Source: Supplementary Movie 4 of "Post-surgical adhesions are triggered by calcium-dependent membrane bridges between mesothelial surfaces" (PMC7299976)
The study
The authors coat microcarrier beads with Met-5A cells, a human mesothelial cell line (mesothelium is the cell layer that lines internal organs), stress them, and use this as an in vitro model of how organ surfaces stick together after surgery. They also work with a mouse adhesion model and human tissue.

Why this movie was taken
It is part of the description of the shape and behaviour of stressed cells. The cells are Met-5A grown on beads, stressed (in this model usually by a 15 min exposure to air, but the movie legend does not name the stress), and expressing LifeAct-mCherry, which labels actin filaments (red). A few green specks are visible; the legend does not mention a green marker, so what they are is not stated. The paper describes multiphoton live imaging for LifeAct cells on beads. Single panel; the printed clock runs from 0:00:00 to 0:12:26 (read as h:mm:ss) over 8 frames, just under 2 min apart if evenly spaced. No scale bar; time since stress not given.

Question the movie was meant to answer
What form does the actin-labelled part of a stressed cell take, and how do its different parts change or move over about 12 minutes?

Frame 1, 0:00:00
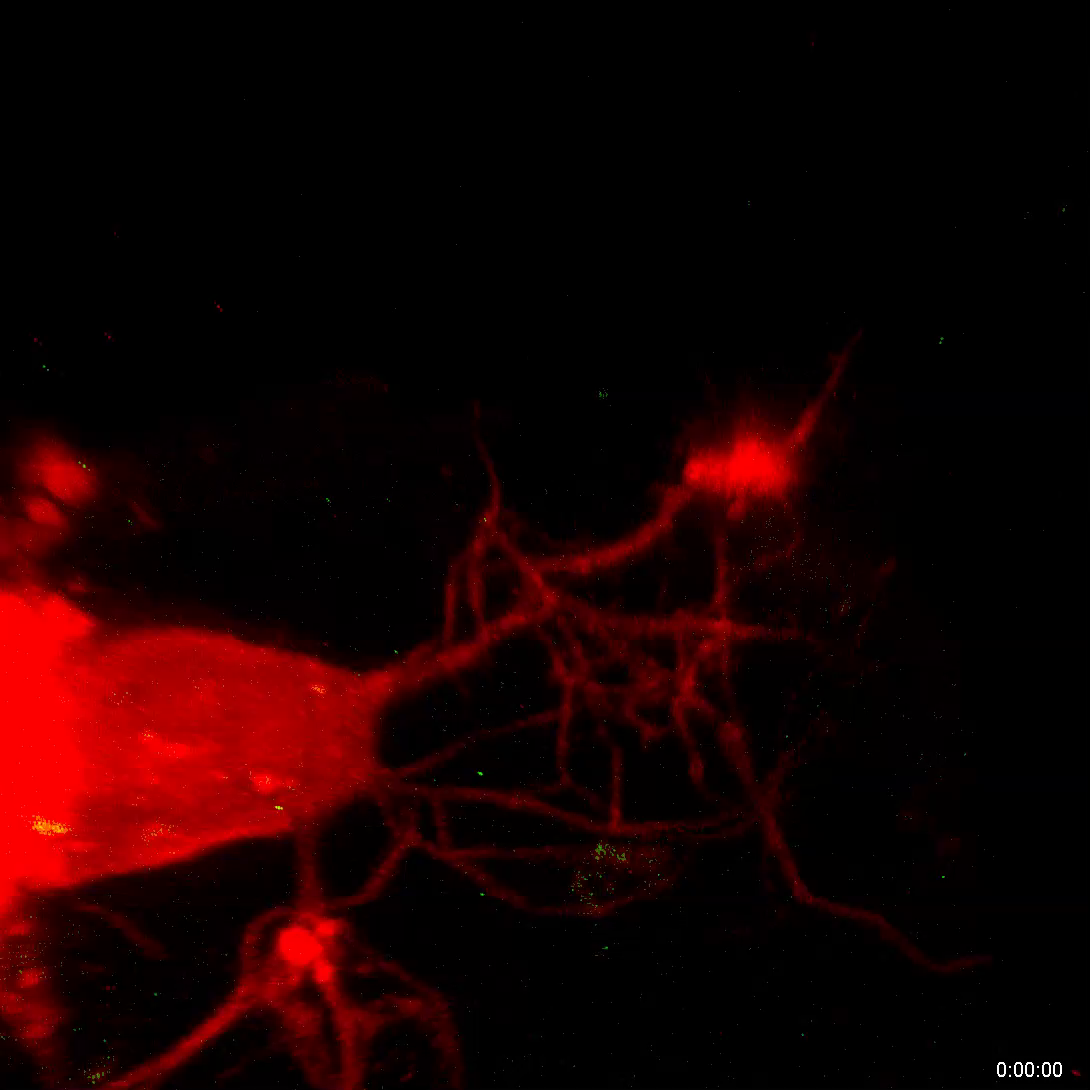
Mesothelial cells normally lie as a flat, tightly joined sheet that gives organs a slippery covering, with actin concentrated in the cortex, at cell junctions and in short microvilli. Here Met-5A cells stand in for that sheet on a bead, and the movie asks what their actin-based structures do after stress. LifeAct-mCherry binds filamentous actin, though its unbound pool also fills cytoplasm, so brightness partly reports cell thickness.

The stressed cell has already abandoned the flat form. A broad, tapering actin-labelled body extends from a saturated mass, probably cells crowded on the bead. Its lower flank is nearly straight, but its narrow end curves inward between the roots of its processes, as a cell edge does when held under tension between fixed points. From this end, the cell sends out stout stalks that divide into a mesh of thin, kinked processes, far longer and more branched than microvilli or typical straight filopodia. Some seem to join into closed loops, although overlap in depth could give the same look.

Two compact, bright bodies sit within these extensions: one far out on a thick stalk, the other close to the main body with several arms radiating from it. They could be actin-rich swellings or parts of neighbouring cells. One frame cannot show which processes are growing, retracting or anchored.

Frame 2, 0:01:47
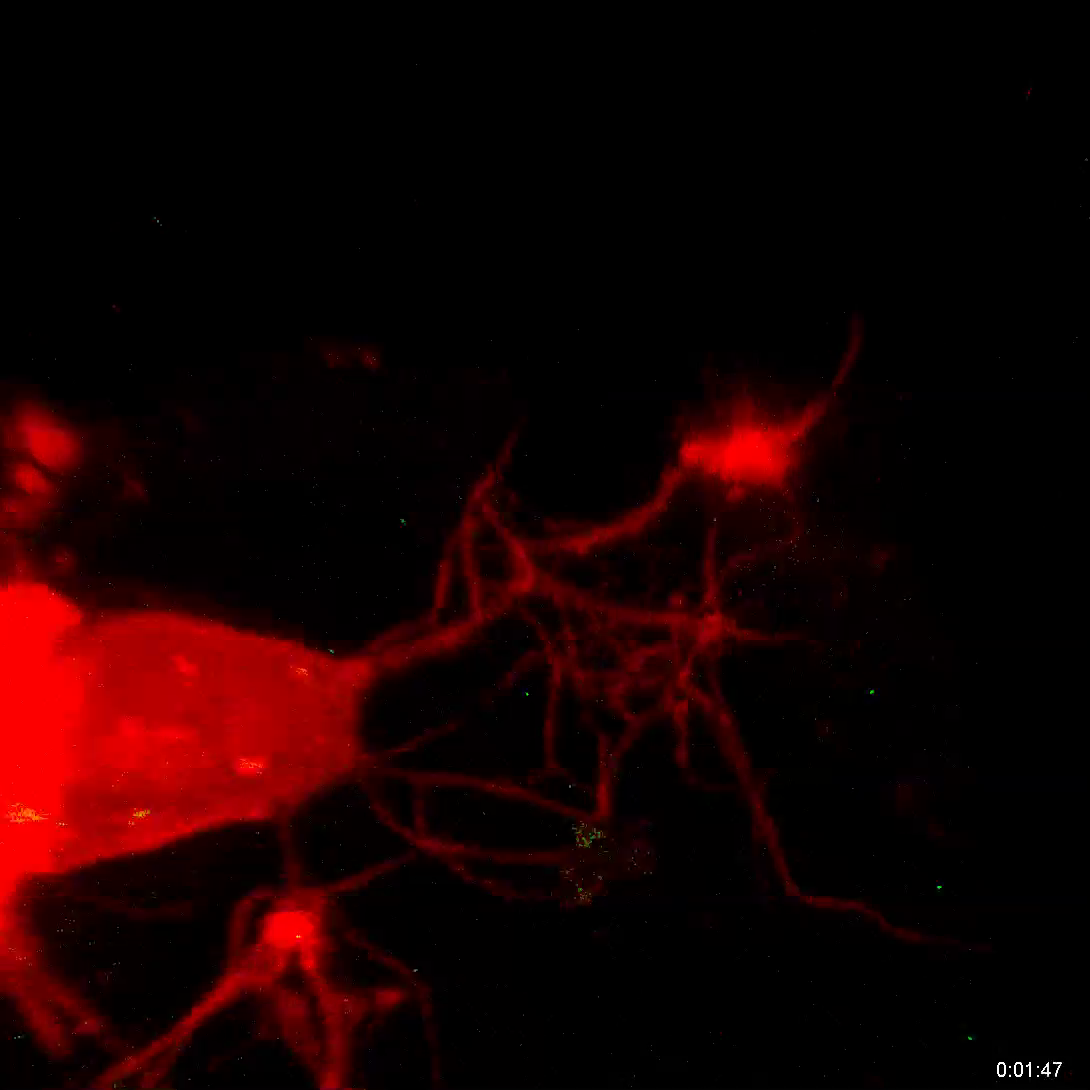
The stressed cell keeps its main architecture while its finest processes rearrange within two minutes. The tapering body, stout stalks and distant bright body persist, shifting together only slightly, which is probably mostly sample drift. Around them, the free twig above the branch point swings toward the distal body, and the long strands running out from the body's narrow end now fade out well short of their earlier reach. A short upright process among them appears newly linked to the mesh by an oblique strand.

Retraction, bending or movement out of the imaged depth could each explain the lost strands, so this is not proof of actin disassembly. The thick stalks probably hold stable bundles, while the thin processes are weakly anchored.

Near the lower bright body, the bridge to the main cell looks thinner and a neighbouring kinked link is straighter, as if pulled taut. That body's lobes look less distinct, so it is deformable or turning.

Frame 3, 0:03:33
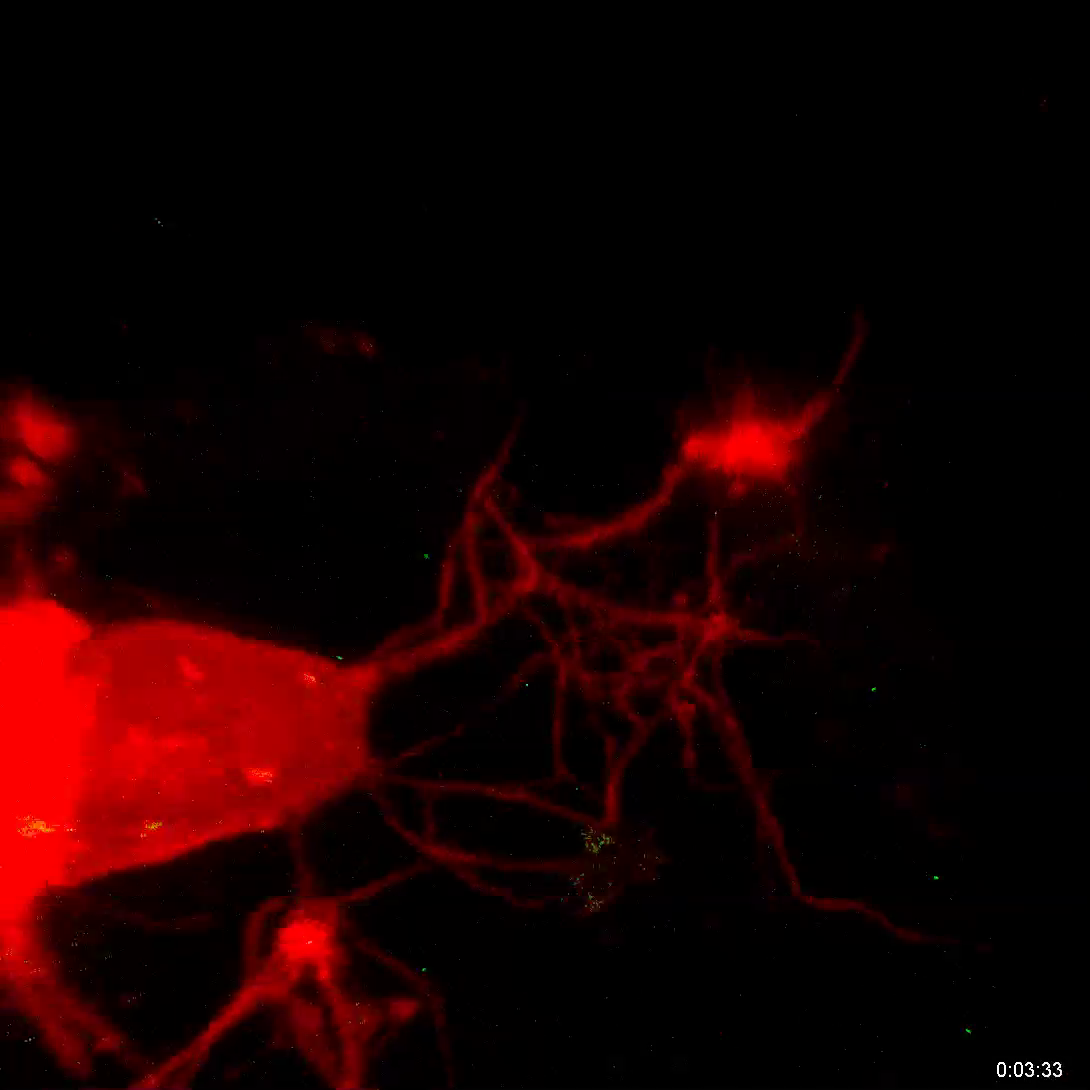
The extension network now behaves more like one connected piece than like a set of independently probing filopodia. The tapering body, lower bright body and roots of the stalks shift toward the mesh by more than the distal body does, while the branch points keep nearly the same arrangement. This graded shift fits a slight turn of the cell with its bead, although a pull from within the cell remains possible. The signals above the main mass move the opposite way, so they probably belong to another structure or depth.

I see no clear new branch or large retraction. The faint loop beneath the distal body becomes more broken, while the oblique strand between the main body and the mesh can be followed nearly to its junction. Fine strands can therefore change visibility without being dismantled.

The bridge to the lower bright body persists without obvious further thinning, which weakens my earlier idea of it being pulled taut. The thick stalks hold their form, consistent with stable actin bundles.

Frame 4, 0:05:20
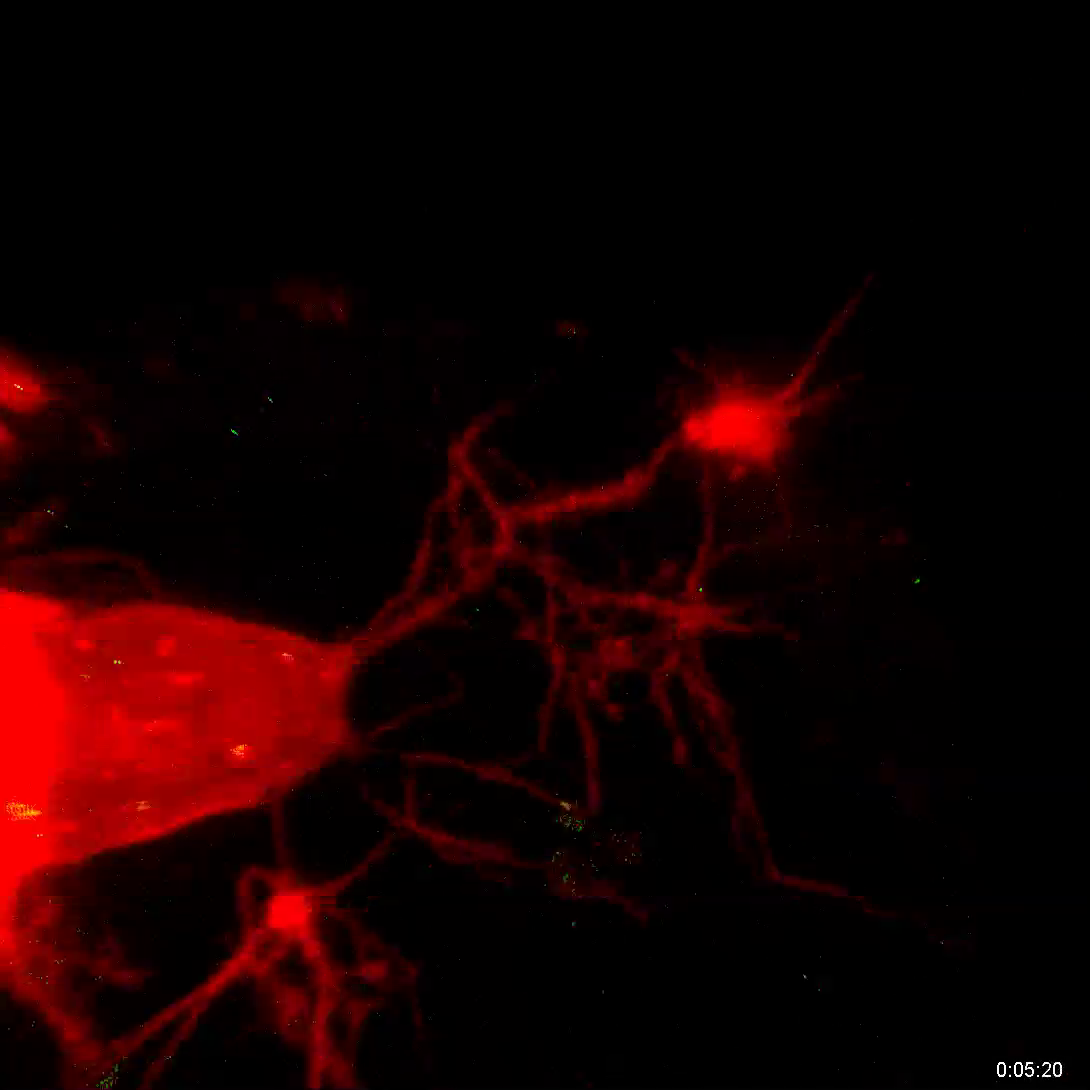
The stressed cell now remodels its fine processes independently, while the thick stalks keep their layout. The body and mesh drift back together, opposite to the earlier shift, which favours sample movement over a sustained pull by the cell.

Within the mesh, the oblique strand that nearly reached the junction now ends well short in a curved tip. The upright process beside the speck cluster keeps its lower end in place but now runs straight up to a different part of the mesh, and the two lowest long strands close into one sloping band. Not every link gives way: a neighbouring downward process stays joined to the strand below it through a short side branch. The network therefore does not move only as one piece, and some contacts are probably loose or were overlaps in depth, though strands may also have left the imaged depth. The free twig bends over toward the distal body.

The distal body looks rounder, with a straighter, slightly longer terminal process and short spikes around it, from actin polymerising into filopodium-like protrusions or simply from turning. The lower bright body is more compact, and its bridge persists. New bright patches appear within the main body, and a curved process becomes visible along its upper flank; both could be local actin gathering or structures turning into view.

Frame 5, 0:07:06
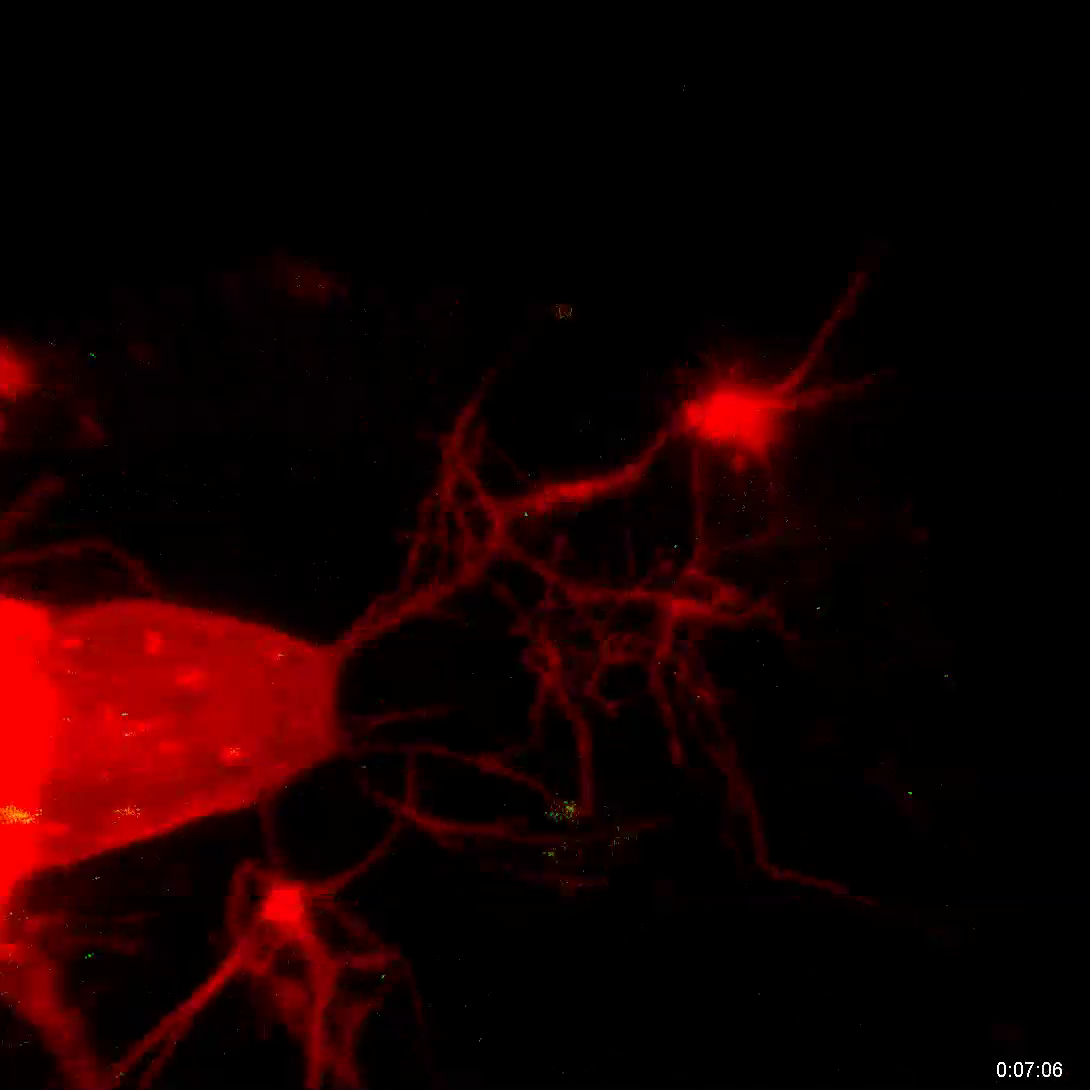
The stressed cell keeps its thick stalks in place while its finest processes go on bending and reaching. The free twig above the branch point, bent over toward the distal body a frame ago, now stands straighter and reaches farther outward. A side spike on the distal body can be followed about a quarter farther from its centre, and the main terminal process slightly farther. These gains exceed the slight shared shift of body and mesh, so actin polymerising at the tips is possible, though unbending or rotation into view would look the same.

Near the main body, the short oblique strand loses its curved tip and swings down to lie flatter. Beneath it, the single sloping band parts into two strands again: one lifts to run almost level, while a fainter one still slopes below it. Such pivoting suggests flexible processes without firm distal anchorage.

On the stalk to the distal body, a stretch near the base brightens by about a third, a swelling that could be local actin accumulation or cytoplasm moving along the stalk. Below the twig, several near-parallel strands show and a small loop appears within the mesh, perhaps bundles splaying apart or existing strands seen more sharply. The bridge to the lower bright body persists.

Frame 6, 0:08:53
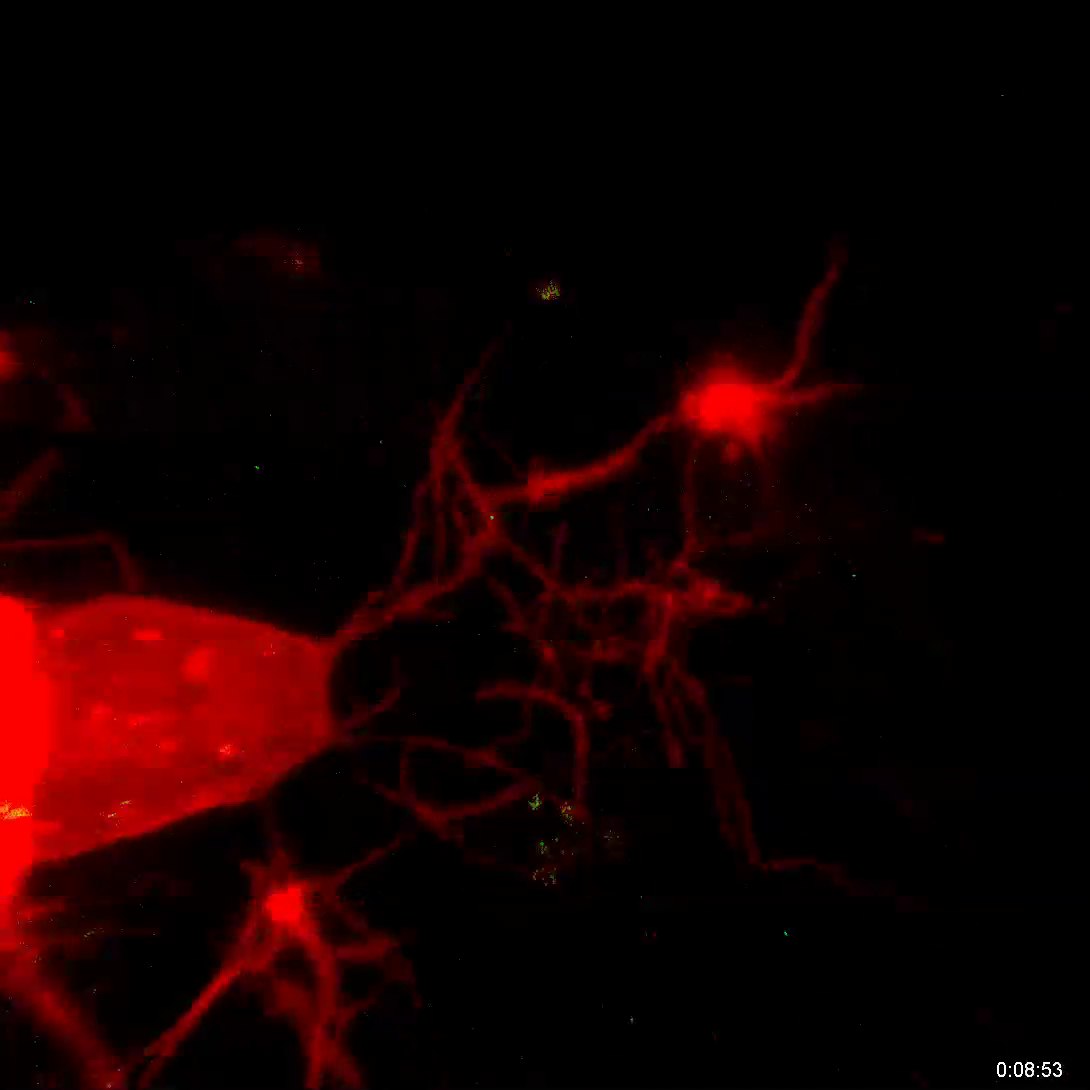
The stressed cell's fine processes make large swings, while its thick stalks keep their layout. The downward process in the mesh keeps its lower end nearly in place, but its upper part no longer climbs to the junction above. It now arches toward the main body and ends freely, so its link to the mesh was probably loose or only an overlap. Nearer the body, the long strand that ran level now curves up to meet the strand above, enclosing a loop, while the fainter strand below it stays sloping. The short oblique process swings back up, reversing its earlier drop.

These motions run in different directions and exceed the small shared drift, so the processes are bending separately. Actin turnover, myosin pulling or passive fluid motion could drive this. The new meeting point could be contact, but does not prove adhesion or fusion.

On the distal body, the terminal process turns more upright and bends, while its side spike reaches slightly less far, weakening the case for steady tip growth. The stalk's swelling stays as bright and now sits more compactly, nearer the stalk's base, so it has persisted for two frames. Within the main body, one bright patch spreads to nearly one and a half times its previous area, which could be actin gathering there or a structure turning into view.

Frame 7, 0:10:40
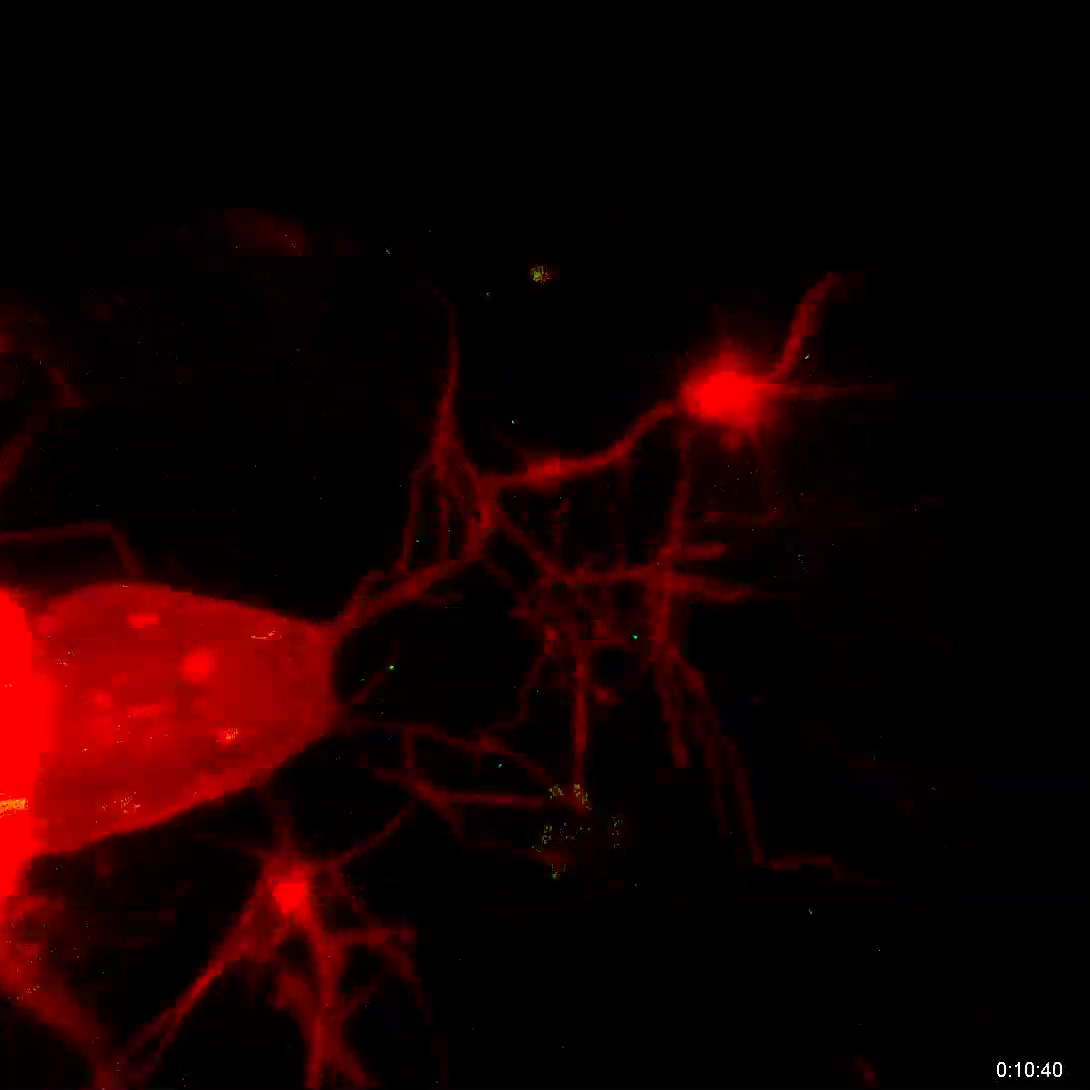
The stressed cell's fine processes reverse many of their latest swings, so they are flexing back and forth around lasting roots and not advancing in one direction. The downward process in the mesh, which arched freely toward the main body, stands straight again and meets the mesh above, its lower end little moved. The long strand that had curved up levels out, opening the loop it had closed, so that meeting was brief contact or overlap, not stable adhesion.

The twig above the branch point swings upright by 20 to 30 degrees, away from the distal body. At the mesh's outer end, a compact cluster now appears as two separate prongs, perhaps a splayed bundle or processes rotating into view.

On the distal body, the side spike reaches farther again while the terminal process looks shorter and blunter. Local actin assembly and loss could do this, but so could tilting through depth. The stalk's swelling keeps its peak brightness, though its outline is smoother, so it remains a candidate for lasting actin or cytoplasm accumulation. The rounded bright patch in the main body grows a little further. The main body and thick stalks hold their form through a small shared shift.

